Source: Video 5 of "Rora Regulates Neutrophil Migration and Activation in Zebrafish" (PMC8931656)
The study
The authors use living zebrafish larvae, with some work on human neutrophils and neutrophil-like cells, to test what the microRNA miR-99 and the transcription factor Rorα do in neutrophils.

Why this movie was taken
It compares single neutrophils in 3-day-old larvae of two lines, side by side. Left, labelled "mcherry": control line whose neutrophils express mCherry alone. Right, labelled "DN": neutrophils express mCherry together with a dominant-negative Rorα, a truncated form lacking the ligand-binding domain, meant to occupy DNA sites without activating transcription. Both lines were crossed to Tg(mpx:GFP-UtrCH). Magenta is mCherry, showing the neutrophil; green is GFP-UtrCH, which labels stable actin in neutrophils. Fluorescence time-lapse, one frame per minute; the printed clock runs from 0 to 7 min (the legend says 10 min were recorded). Scale bar 20 µm according to the movie legend. The body region filmed is not stated for this movie.

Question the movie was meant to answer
What are the shape and stable-actin distribution of neutrophils over time in each line, and do they differ?

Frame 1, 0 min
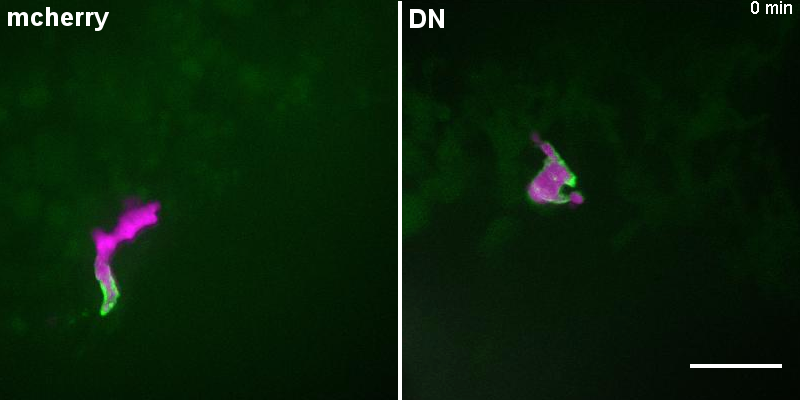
Each half shows one neutrophil in the tissue of a living larva, a cell that crawls by keeping a front and a back. In migrating neutrophils generally, Rac-driven actin branching pushes the leading edge out, while RhoA and myosin II contract a cortex of more stable filaments that squeezes the rear forward. UtrCH binds that stable F-actin and labels fast-turnover leading-edge actin poorly, so its GFP usually marks the tail; mCherry fills the cell and gives its outline. The experiment asks whether this polarity needs transcription controlled by Rorα, which the dominant-negative form should block at its DNA sites.

The control neutrophil already looks strongly polarised. It is bent and stretched to roughly 30 µm, with stable actin lining the cortex of one narrow end and almost none in the broad, lobed other end, so the narrow end is probably the uropod and the lobed end the front.

The DN neutrophil is more compact, with two thin protrusions from a central body. Its stable actin runs along much of the cortex, with a bright patch in the notch near one protrusion, so no single rear is obvious. A single frame cannot separate lost polarity from a cell caught turning; the coming minutes can test that.

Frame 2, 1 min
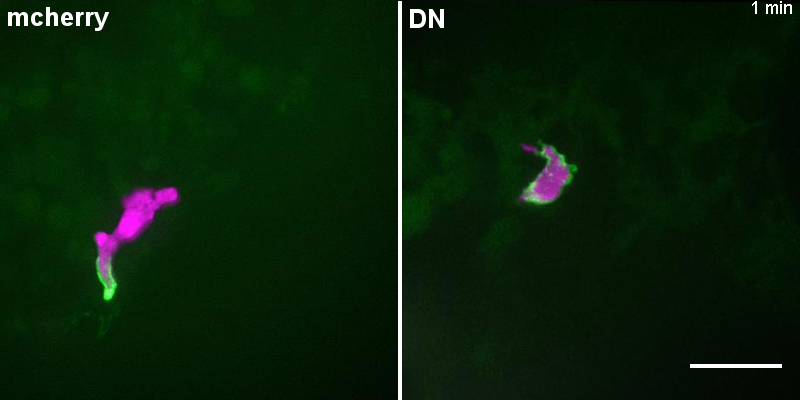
The control neutrophil is crawling in the direction its polarity predicted. The lobed end, still almost free of UtrCH, has pushed out a blunt new protrusion about 5 µm ahead, while the UtrCH-lined narrow end has moved up by roughly 3-4 µm. This supports calling them front and uropod. Stable actin is now densest at the uropod tip, where actomyosin contraction is probably squeezing cytoplasm forward through the narrow neck, though myosin is not labelled. The small bud at the bend stays put as the cell body advances.

The DN neutrophil has reshaped without clear net movement. Its lower protrusion and the adjoining notch have gone, the upper one has swung sideways, and small UtrCH-rich bumps have appeared along one flank. Stable actin still outlines most of the cortex, but a dense patch now sits at the lower end, and a tiny nub poor in UtrCH has emerged just beyond it, possibly the seed of a new front. Its stable-actin pole is therefore shifting rather than held at one rear, although one minute could still catch a turn.

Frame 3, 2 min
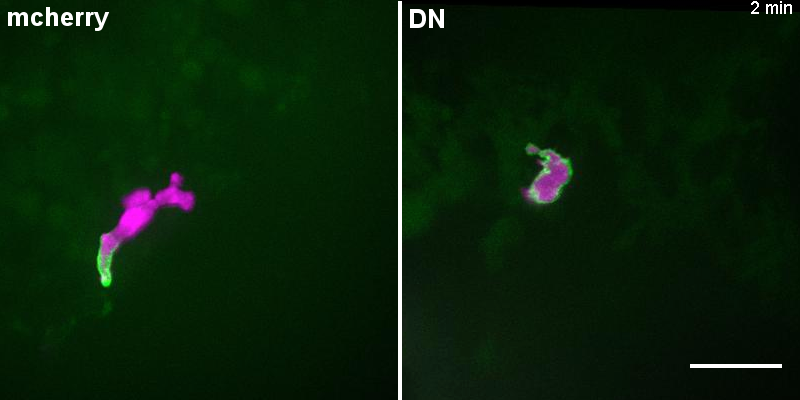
The control neutrophil keeps crawling with the same front and back. Its blunt protrusion, still without visible UtrCH, has advanced about 3 µm and forked into two short lobes, perhaps exploring alternative paths as competing zones of Rac-driven actin assembly; neither has won yet. An older lobe lags behind a deepening cleft. The uropod tip has moved up by another 3 µm or so, matching the front, so retraction keeps pace with protrusion. The bud at the bend has shrunk, and stable actin now lines the cortex there. Cortex the body has passed is probably being converted into contractile rear.

The DN neutrophil again reshapes in place. Its upper protrusion, mostly bare of UtrCH a minute ago, now has a stable-actin outline and a UtrCH-rich crease at its base, and the flank bumps have smoothed. At the opposite, lower end the UtrCH-poor nub has grown slightly, with dense stable actin directly behind it. The cell may therefore be closing down one protrusion while starting another, which keeps a turn possible, but stable actin still surrounds most of the cell and marks no single rear.

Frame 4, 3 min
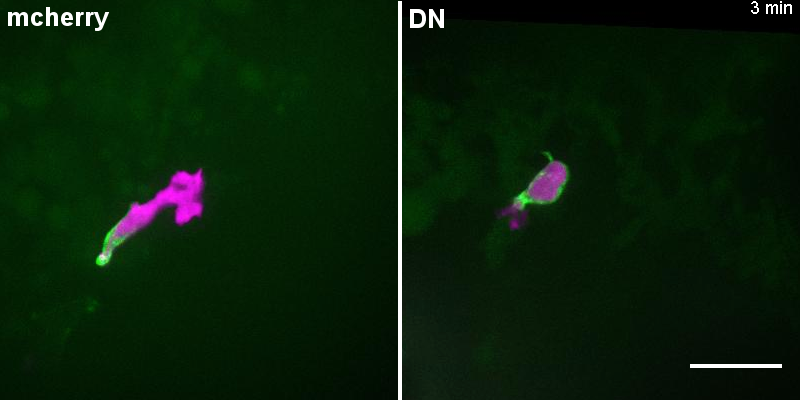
The control neutrophil spreads its front while drawing its back up in step. The older lagging lobe has shrunk to a small bump, and the leading end has widened into several lobes, still without visible UtrCH. Protrusive activity has thus concentrated there, without one lobe winning. The uropod tip has moved up about 5 µm and the bend has straightened, yet the length from tail to leading lobe stays near 32 µm, so retraction and protrusion remain balanced. Cytoplasm from the contracting rear and the shrinking lobe probably feeds the spreading front. Stable actin remains densest at the uropod tip.

The DN neutrophil has changed most: its upper protrusion has collapsed to a thin UtrCH-positive thread, its body has become a smooth oval, and its lower end, where a nub sat a minute ago, has sent out a dim, irregular protrusion of roughly 6-7 µm. This protrusion is largely free of UtrCH, so the cell can still make a front poor in stable actin. But stable actin is brightest at the protrusion's neck rather than at the opposite end, where it forms only a thin outline. The neck might be misplaced contraction or a squeeze through a tissue gap. The body has hardly followed yet, so a turn remains possible.

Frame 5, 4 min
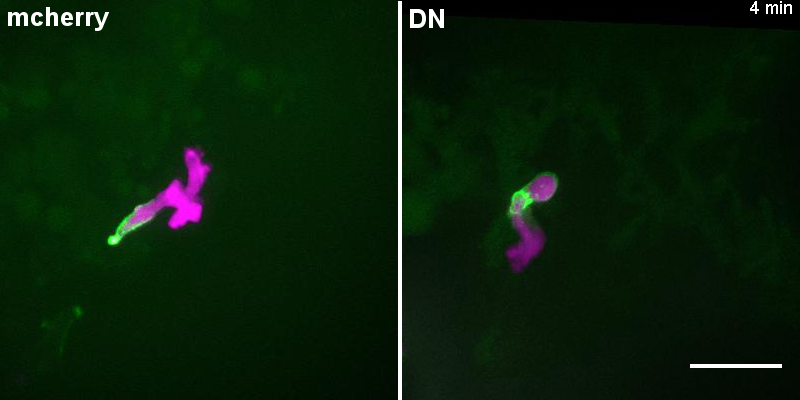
The DN neutrophil is now moving cytoplasm into its new front. The dim protrusion of a minute ago has thickened and reached about 9 µm further, while the rounded body behind it has shrunk to roughly half its projected area and its far end has moved up by 3-4 µm. The upper thread is gone. This strengthens the turn explanation: the cell can still build one dominant front, almost free of UtrCH. Its stable actin, however, is concentrated in a collar at the waist, with only a thinner outline around the trailing body. The collar has stayed almost in place while the cell passes through it, which fits a tissue gap or a contractile ring, perhaps both. One minute of filling does not show that the cell will hold this front.

The control neutrophil has split its front into a long new arm and a shorter lobe, neither with visible UtrCH. Its uropod has advanced another 5 µm or so and its tip remains a knob rich in stable actin, so contraction probably stays focused at the rear even while the front branches.

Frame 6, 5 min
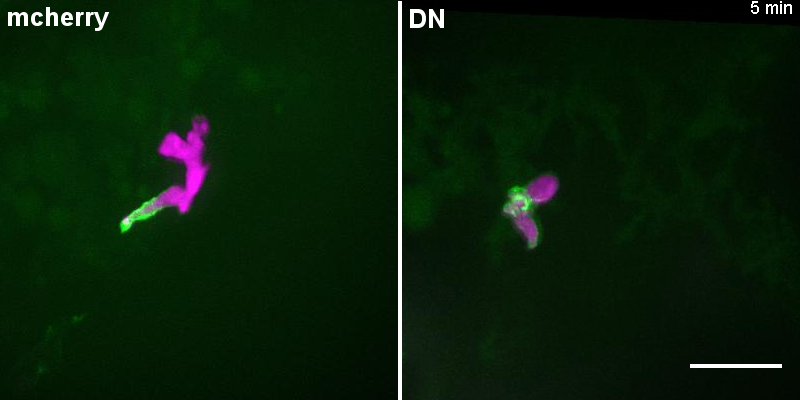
The DN neutrophil abandons the front it was filling. That protrusion has pulled back by about 5 µm, narrowed, and gained a stable-actin outline that is strongest at its tip, while the former trailing body has stopped advancing, begun to refill, and kept only a faint outline of its own. The two ends are therefore exchanging character, perhaps the start of a reversal. The collar at the waist has become a crumpled, UtrCH-rich knot bulging sideways, which a tissue gap alone explains poorly. Contraction centred between two competing ends, rather than behind one front, would explain the stalled movement, although contraction itself is not reported here.

The control neutrophil resolves its branched front. The long arm wins, extending about 7 µm and sprouting a new side lobe, while the shorter lobe shrinks to a nub as cytoplasm probably drains into the arm. The uropod follows by about 4 µm and remains the pole rich in stable actin, so the cell turns by choosing a new front while keeping the same end as its rear.

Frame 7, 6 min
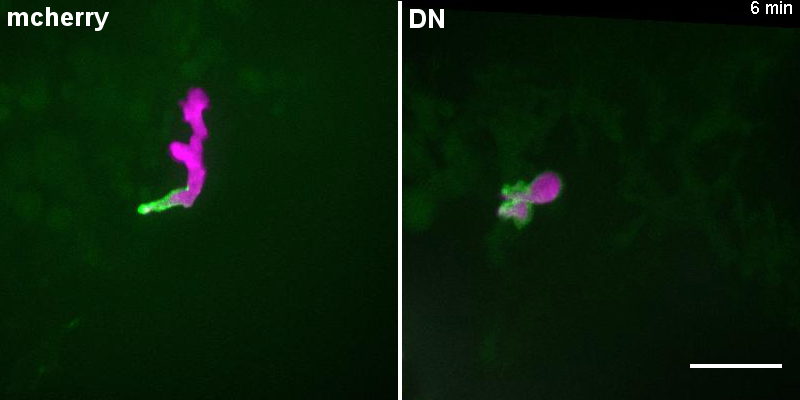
The DN neutrophil withdraws its abandoned front and sends its contents back. That front has pulled in by another 5 µm or so and merged with the waist knot into one crumpled, UtrCH-rich mass with short projections. The former trailing body is now a smooth, rounded lobe, about 15% larger in projected area, with only a thin stable-actin outline. Stable actin is therefore gathered toward the end that led two minutes ago, so the cell can still concentrate it on one side but does not keep it at the same one. This looks like a reversal of polarity, yet the far edge of the rounded lobe has moved out by no more than about 1 µm, so the cell is not travelling that way. The lobe is probably being filled by cytoplasm displaced from the retracting side rather than driven by strong actin assembly.

The control neutrophil keeps its axis and travels. Its winning arm extends about 6 µm and broadens at the tip, the newer side lobe shrinks, and the uropod follows by 5-6 µm. Stable actin is dense in the uropod knob and now reaches the bend, strongly along its inner cortex and faintly along the outer, consistent with passed cortex joining the rear.

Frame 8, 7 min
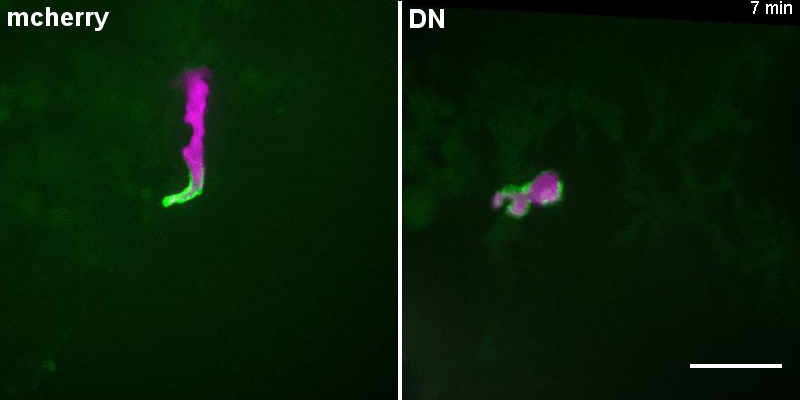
The DN neutrophil does not settle into the reversed polarity. Its smooth lobe has gained a bright stable-actin patch at the far edge and another near its base, without advancing. In blebs generally, a cortex assembles under the inflated membrane and can stall its expansion [PMC3989058], and this would fit a pressure-filled lobe. But the lobe is the old cell body, and a thin outline was already present a minute ago, so a second stable-actin pole forming at the opposite end fits as well. Meanwhile, the crumpled mass has loosened into two small lobes, one reaching about 1.5 µm outward; both still carry UtrCH, so neither resembles the bare front seen earlier. Stable actin is scattered over both ends and the waist, and the cell has barely moved.

The control neutrophil still advances along one axis: its front gains about 4 µm, its uropod 5-6 µm, and the side lobe shrinks to a nub. The dim leading tip is probably thin or leaving focus. Stable actin now lines both sides of the bend strongly, supporting the idea that passed cortex joins the rear. The contrast fits a role for Rorα in maintaining polarity, but rests on one cell per line.

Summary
A crawling neutrophil generally pushes out a front of rapidly turning-over actin and contracts a rear cortex of stable filaments, which UtrCH marks. The control neutrophil kept this arrangement from 0 to 7 min. Stable actin stayed in the rear 10-14 µm of a cell 30-36 µm long, while the front extended, forked (2 min), branched (4 min) and resolved into one arm (5-7 min). The uropod moved about 27 µm net, roughly 4 µm/min, so the cell steered by choosing among front lobes while keeping one rear.

The DN neutrophil remade its polarity repeatedly. Stable actin outlined most of the cell at 0-2 min while a small UtrCH-poor nub appeared at one end (1-2 min). The nub grew into a front as stable actin gathered in a waist collar behind it (3-4 min). That front retracted at 5 min, the collar became a crumpled mass, and the opposite end refilled as a rounded lobe (5-6 min). By 7 min stable actin was scattered over both ends and the waist. The cell centre ended only about 6 µm from its start, against about 29 µm for the control. Contraction, which is not labelled, probably never stayed behind one front long enough to move it.

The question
The two cells differ. The control neutrophil is elongated, with a lobed front almost free of UtrCH and a narrow, UtrCH-rich uropod in every frame; 0, 4 and 7 min show this best. The centre of its stable actin lies 11-14 µm behind the cell centre throughout. In the DN neutrophil this offset is below 1 µm at 0-3 min, reaches about 4 µm at 4 min and falls to 1 µm by 7 min. Its shape changes from compact to elongated to lobed, and its stable actin moves among cortex, waist and both ends (2, 4, 5 and 7 min). It can polarise briefly, as at 4 min, so the defect looks like one of maintenance.

The movie answers clearly for these two cells but only partly for the lines. It follows one neutrophil per line for 8 frames, in an unstated region, where tissue or guidance cues could differ. Where mCherry is bright, UtrCH reads below the tissue background, so faint stable actin in the fronts could be missed. It cannot show how Rorα acts.

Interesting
1. Control cortex appears to join the rear as the body passes: stable actin appears at the bend by 2 min and lines the new bend at 6-7 min. This could mean position behind the front sets contractile identity, or that existing cortex slides forward. Moderately sure. Photobleaching or photoconverting cortical actin would separate assembly from sliding.

2. The DN waist collar (3-4 min) stays put, then crumples sideways (5 min). It forms just behind the growing front, where stable actin was already dense beside the nub at 1-2 min. Contraction may be misplaced between two competing ends, or a tissue gap may trigger it. Low to moderate confidence. Imaging a myosin light chain reporter with labelled surrounding tissue, plus mild ROCK inhibition, would help.

3. The rounded DN lobe empties and refills: its projected area falls to 27 µm² at 4 min and rises to 40 µm² at 7 min. Its stable-actin outline fades at 5 min, is thin but complete at 6 min and gains bright patches at 7 min. This could be pressure-driven filling with cortex reassembly, as in a bleb, or a second stable-actin pole forming at that end. Low confidence at one frame per minute. Fast imaging of a membrane marker with total F-actin, and myosin inhibition, would test it.

